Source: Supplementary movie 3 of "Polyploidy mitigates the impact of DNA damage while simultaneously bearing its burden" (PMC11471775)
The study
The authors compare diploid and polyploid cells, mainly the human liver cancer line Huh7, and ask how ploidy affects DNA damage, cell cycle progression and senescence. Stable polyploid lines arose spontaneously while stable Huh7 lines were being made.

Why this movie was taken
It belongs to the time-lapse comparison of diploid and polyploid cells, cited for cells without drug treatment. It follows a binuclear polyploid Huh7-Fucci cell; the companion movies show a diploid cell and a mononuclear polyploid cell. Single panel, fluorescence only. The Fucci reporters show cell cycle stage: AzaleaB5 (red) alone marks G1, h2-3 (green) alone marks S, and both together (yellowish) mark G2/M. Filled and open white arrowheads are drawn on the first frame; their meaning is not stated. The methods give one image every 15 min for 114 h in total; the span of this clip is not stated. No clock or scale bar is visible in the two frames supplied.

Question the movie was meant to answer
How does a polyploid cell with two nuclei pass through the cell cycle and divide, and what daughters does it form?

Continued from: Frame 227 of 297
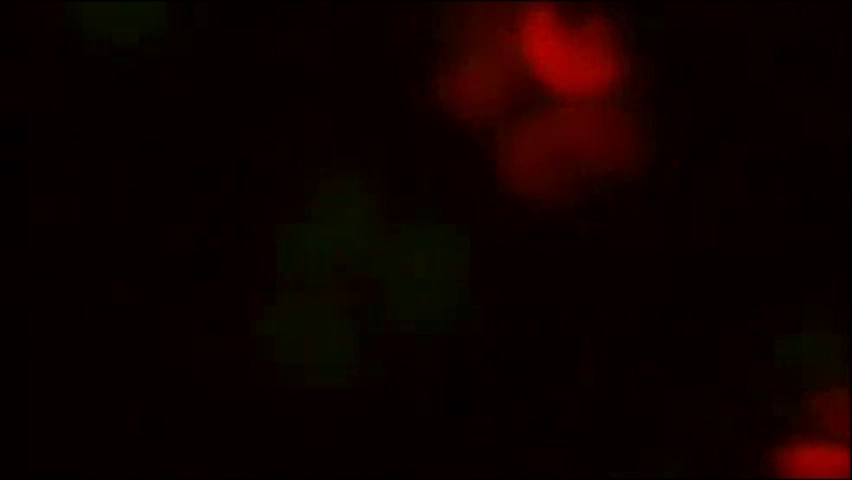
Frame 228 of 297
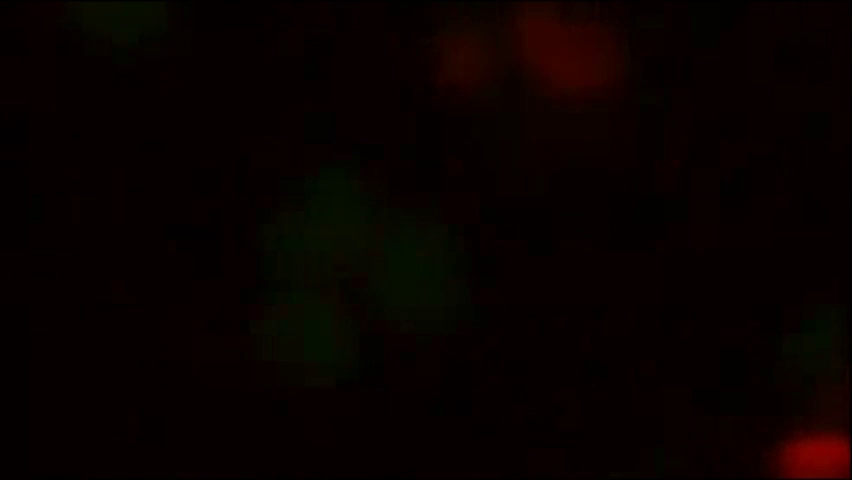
The filled-arrowhead trio continues its probable S-phase entry, with AzaleaB5 falling sharply in all three nuclei within one image, about 15 minutes. The lower nucleus becomes almost undetectable, and the upper one drops by about two-thirds but remains strongest. At the left nucleus only a small, rounded, weak AzaleaB5 body is left, without the nucleus's elongated, notched shape. It may be a remnant signal, or a separate object that the bright nucleus had hidden: a similarly small, dim body moved along this trio's other flank earlier.

A loss this fast fits CUL4-Ddb1-driven destruction, with the upper nucleus starting replication slightly later. Compression may sharpen the step, but an edge neighbour keeps strong AzaleaB5, so a field-wide focus or exposure change is unlikely to explain it. No clear h2-3 has appeared in this trio, consistent with the lag at earlier S-phase entries.

The open-arrowhead trio stays in early S phase, its three nuclei carrying similar, weak h2-3 without clear AzaleaB5. Any gain over one image is within compression flicker, and whether either trio shares one cytoplasm remains unresolved.

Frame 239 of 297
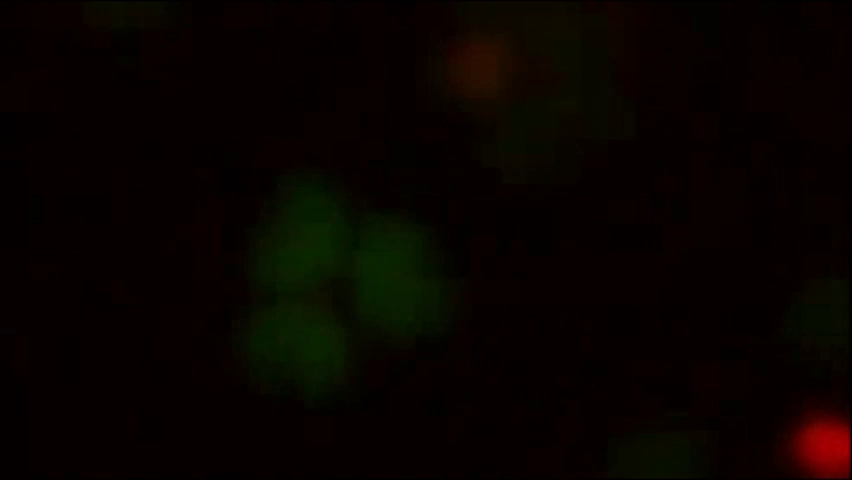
Both trios are now expressing h2-3, so the filled-arrowhead trio joins the other in S phase. Its upper nucleus loses its remaining AzaleaB5 by the next image, and patchy, weak h2-3 then builds over the upper and lower nuclei, supporting S-phase entry there. The left nucleus cannot be judged on its own yet, because a small AzaleaB5-bearing body lies over or beside its place.

That body is probably not a nucleus of the trio. Over these 1.75 h (15 min per distinct image) it keeps the same weak AzaleaB5 level, while the trio's own nuclei fell from saturation within an hour; it is well under half their size; and it jumps back and forth by up to its own diameter while the h2-3 of its neighbours stays put. It also matches the dim body that passed along the trio's other flank in G1. A small neighbouring cell or a fragment would explain it; a trio nucleus failing to replicate is possible but less likely. Some h2-3 in the body could come from overlap with the trio.

The open-arrowhead trio's nuclei gain h2-3 together without AzaleaB5 returning, so they advance through S phase in step.

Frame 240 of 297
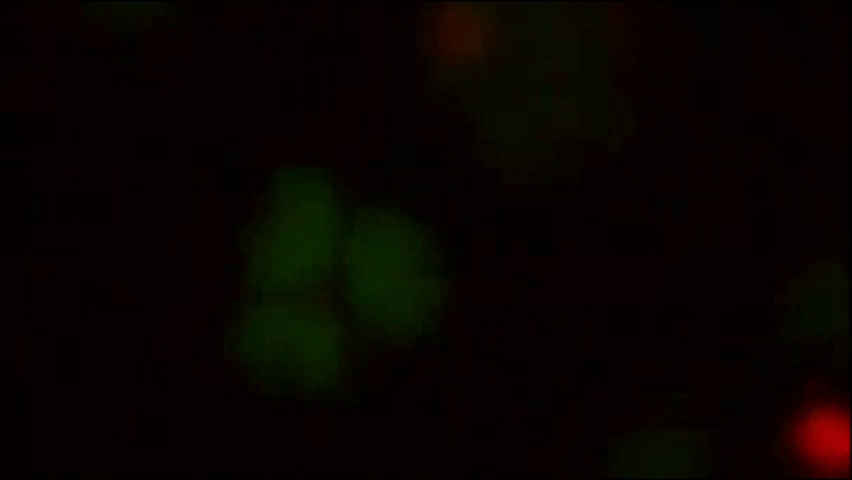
The cell cycle state does not visibly change over this single image, about 15 minutes. The open-arrowhead trio continues S phase in step: all three nuclei carry similar h2-3 with no AzaleaB5 returning, so none shows a sign of reaching G2.

The small AzaleaB5-retaining body beside the filled-arrowhead trio does move, by roughly half its own diameter toward the nearby field edge, while the faint h2-3 of the trio stays put. Such independent movement supports a separate small cell or fragment rather than one of the trio's nuclei, although nuclei can also be moved within one cell. Its AzaleaB5 level does not change. As it shifts, h2-3 remains over the area it leaves, so the trio's left nucleus may already carry h2-3 of its own, but the signal is too weak and patchy to be sure.

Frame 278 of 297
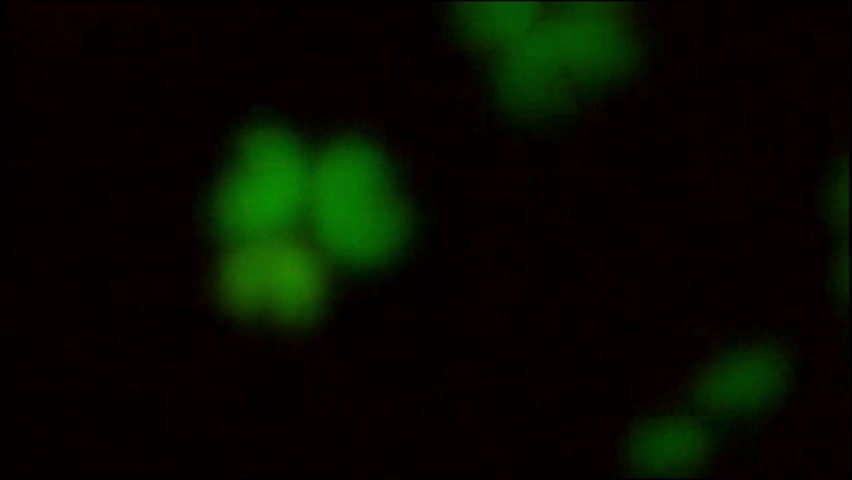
The open-arrowhead trio completes most of S phase, and one nucleus probably reaches G2 first. h2-3 climbs nearly in step in all three nuclei over about 6 h (15 min per distinct image), as expected while APC/C-Cdh1 stays off. AzaleaB5 then returns by frames 272–278 in the lower, smallest nucleus, while the others stay near background. This repeats the parent cells' staggered return: CUL4-Ddb1 destroys the reporter at replicating DNA, so each nucleus regains it when its own replication ends. Less DNA could let the smaller nucleus finish sooner, but that is a guess. The nuclei stay tightly clustered, which suits one trinucleate cytoplasm without excluding attached sister cells.

In the filled-arrowhead trio, h2-3 now fills three lobes, left, upper and lower, so all three nuclei are in S phase together. The small AzaleaB5 body is visible beside the left, h2-3-bearing nucleus as a separate spot that drifts in and out at the field edge and then leaves view. Seeing both at once settles that it was not the left nucleus, and no nucleus of this trio lagged for hours. No second division is visible yet.

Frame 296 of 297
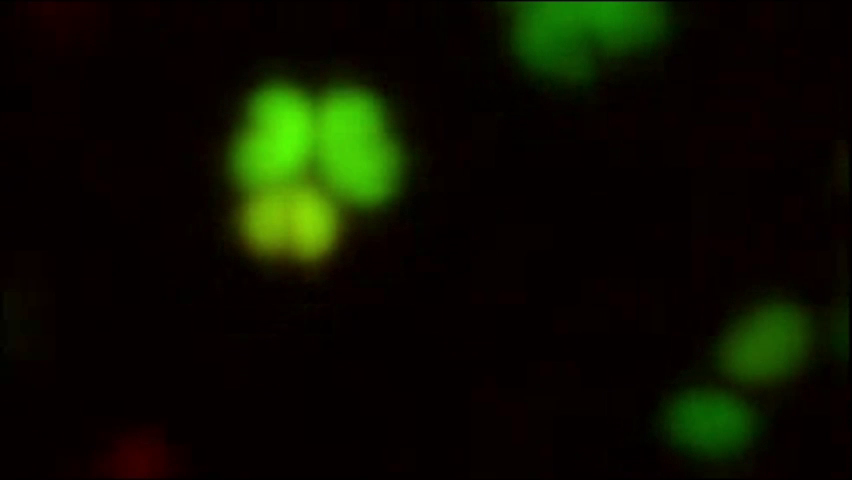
The open-arrowhead trio moves from late S phase into G2, again one nucleus at a time. Over about 3 h at 15 min per distinct image, AzaleaB5 climbs beside h2-3 in the smallest nucleus, confirming its earlier G2 entry. From about frame 281 the two larger nuclei also begin to gain AzaleaB5, clearly so by frame 290, probably because their replication is ending and CUL4-Ddb1 no longer destroys the reporter. Bleed-through is an unlikely explanation, because their AzaleaB5 rises much faster than their h2-3 and was near background when h2-3 was already strong.

All three nuclei become more compact as both reporters brighten, which could reflect early rounding before mitosis, although sharper focus contributes. Their envelopes still hold the reporters, so no second mitosis is seen before the movie ends.

The visible part of the filled-arrowhead trio stays in S phase, with at most a first weak AzaleaB5 gain at the very end. In the separated edge pair, AzaleaB5 rises well ahead in one nucleus, so staggering alone cannot show a shared cytoplasm.

Both tracked polyploid cells thus made three nuclei that cycled again without drug; how many daughter cells hold them remains unresolved.

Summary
CUL4-Ddb1 and APC/C-Cdh1 clear AzaleaB5 and h2-3 at different cell cycle stages (Fucci(CA)5, PMC10958192), so the reporters follow each nucleus from G1 through mitosis. Every third movie frame repeats the one before, so times count distinct images at 15 min each, about 49 h in all. Both marked cells start in G1. The open-arrowhead cell loses AzaleaB5 by about 6.5 h and the filled-arrowhead pair by about 7.5 h, and h2-3 then builds through S phase. AzaleaB5 returns nucleus by nucleus in G2.

The open-arrowhead cell enters mitosis at about 20 h and forms three G1 nuclei by about 23 h. The pair enters at about 25.5 h and has three by about 26 h. Three-way segregation, probably on tripolar spindles, explains this best, though no spindle is labelled.

Both trios leave G1 again after about 13 h and 11.5 h: the open-arrowhead trio at about 36–37 h, the other at about 37.5–38 h. From about 46 h one nucleus of the open-arrowhead trio regains AzaleaB5, and the other two follow by about 48 h. No second mitosis is seen.

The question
The movie answers partly. The binuclear cell replicates in both nuclei, which enter mitosis together (frame 153) and emerge as three G1 nuclei (frame 158). The open-arrowhead cell does the same between frames 120 and 140. Neither shows the two-way division of the companion diploid cell; the companion mononuclear polyploid cell also splits three ways. The nuclei re-enter S phase (frames 216–230) and one trio reaches G2 (frames 275–296), so this division causes no lasting G1 arrest within the movie.

Three nuclei do not establish three daughters. AzaleaB5 left in the cytoplasm at mitotic exit shows three lobes (frames 140–141, 159–161), so furrows probably began between all three masses, but it clears too soon to show whether they closed. Both trios then stay clustered, so one trinucleate cell, a binucleate plus a mononucleate daughter, or three attached daughters all remain possible. Ploidy is not measured.

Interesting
1. AzaleaB5 returns about 2 h apart in nuclei that later break down together within one 15-min image (frames 87–120, and the pair by 153). Nuclei in one cytoplasm may finish replication separately, then wait for a shared mitotic entry. Confidence is moderate to high for the stagger, moderate for its cause. EdU pulses or PCNA foci, with a membrane marker, would test it.

2. Mitosis, from envelope breakdown to h2-3 loss, takes about 3 h in the open-arrowhead cell but only about 45 min in the pair, although both form three nuclei. The companion diploid takes about 30 min and the mononuclear polyploid about 45 min. Multipolarity alone therefore does not explain the delay; more chromosomes, or time spent trying to cluster extra poles, might. Confidence is high for the times, low for the cause. Centrin, tubulin and H2B imaging, with a checkpoint inhibitor, would test it.

3. The dividing cells are three-lobed, yet the open-arrowhead trio stays together for the remaining 26 h and re-enters S phase within about 45 min. Furrows may have regressed or stayed incomplete, leaving shared cytoplasm. Confidence is low, since attached sister cells could look the same. A membrane marker, midbody staining, or photobleaching one nucleus to test for exchange would separate these.

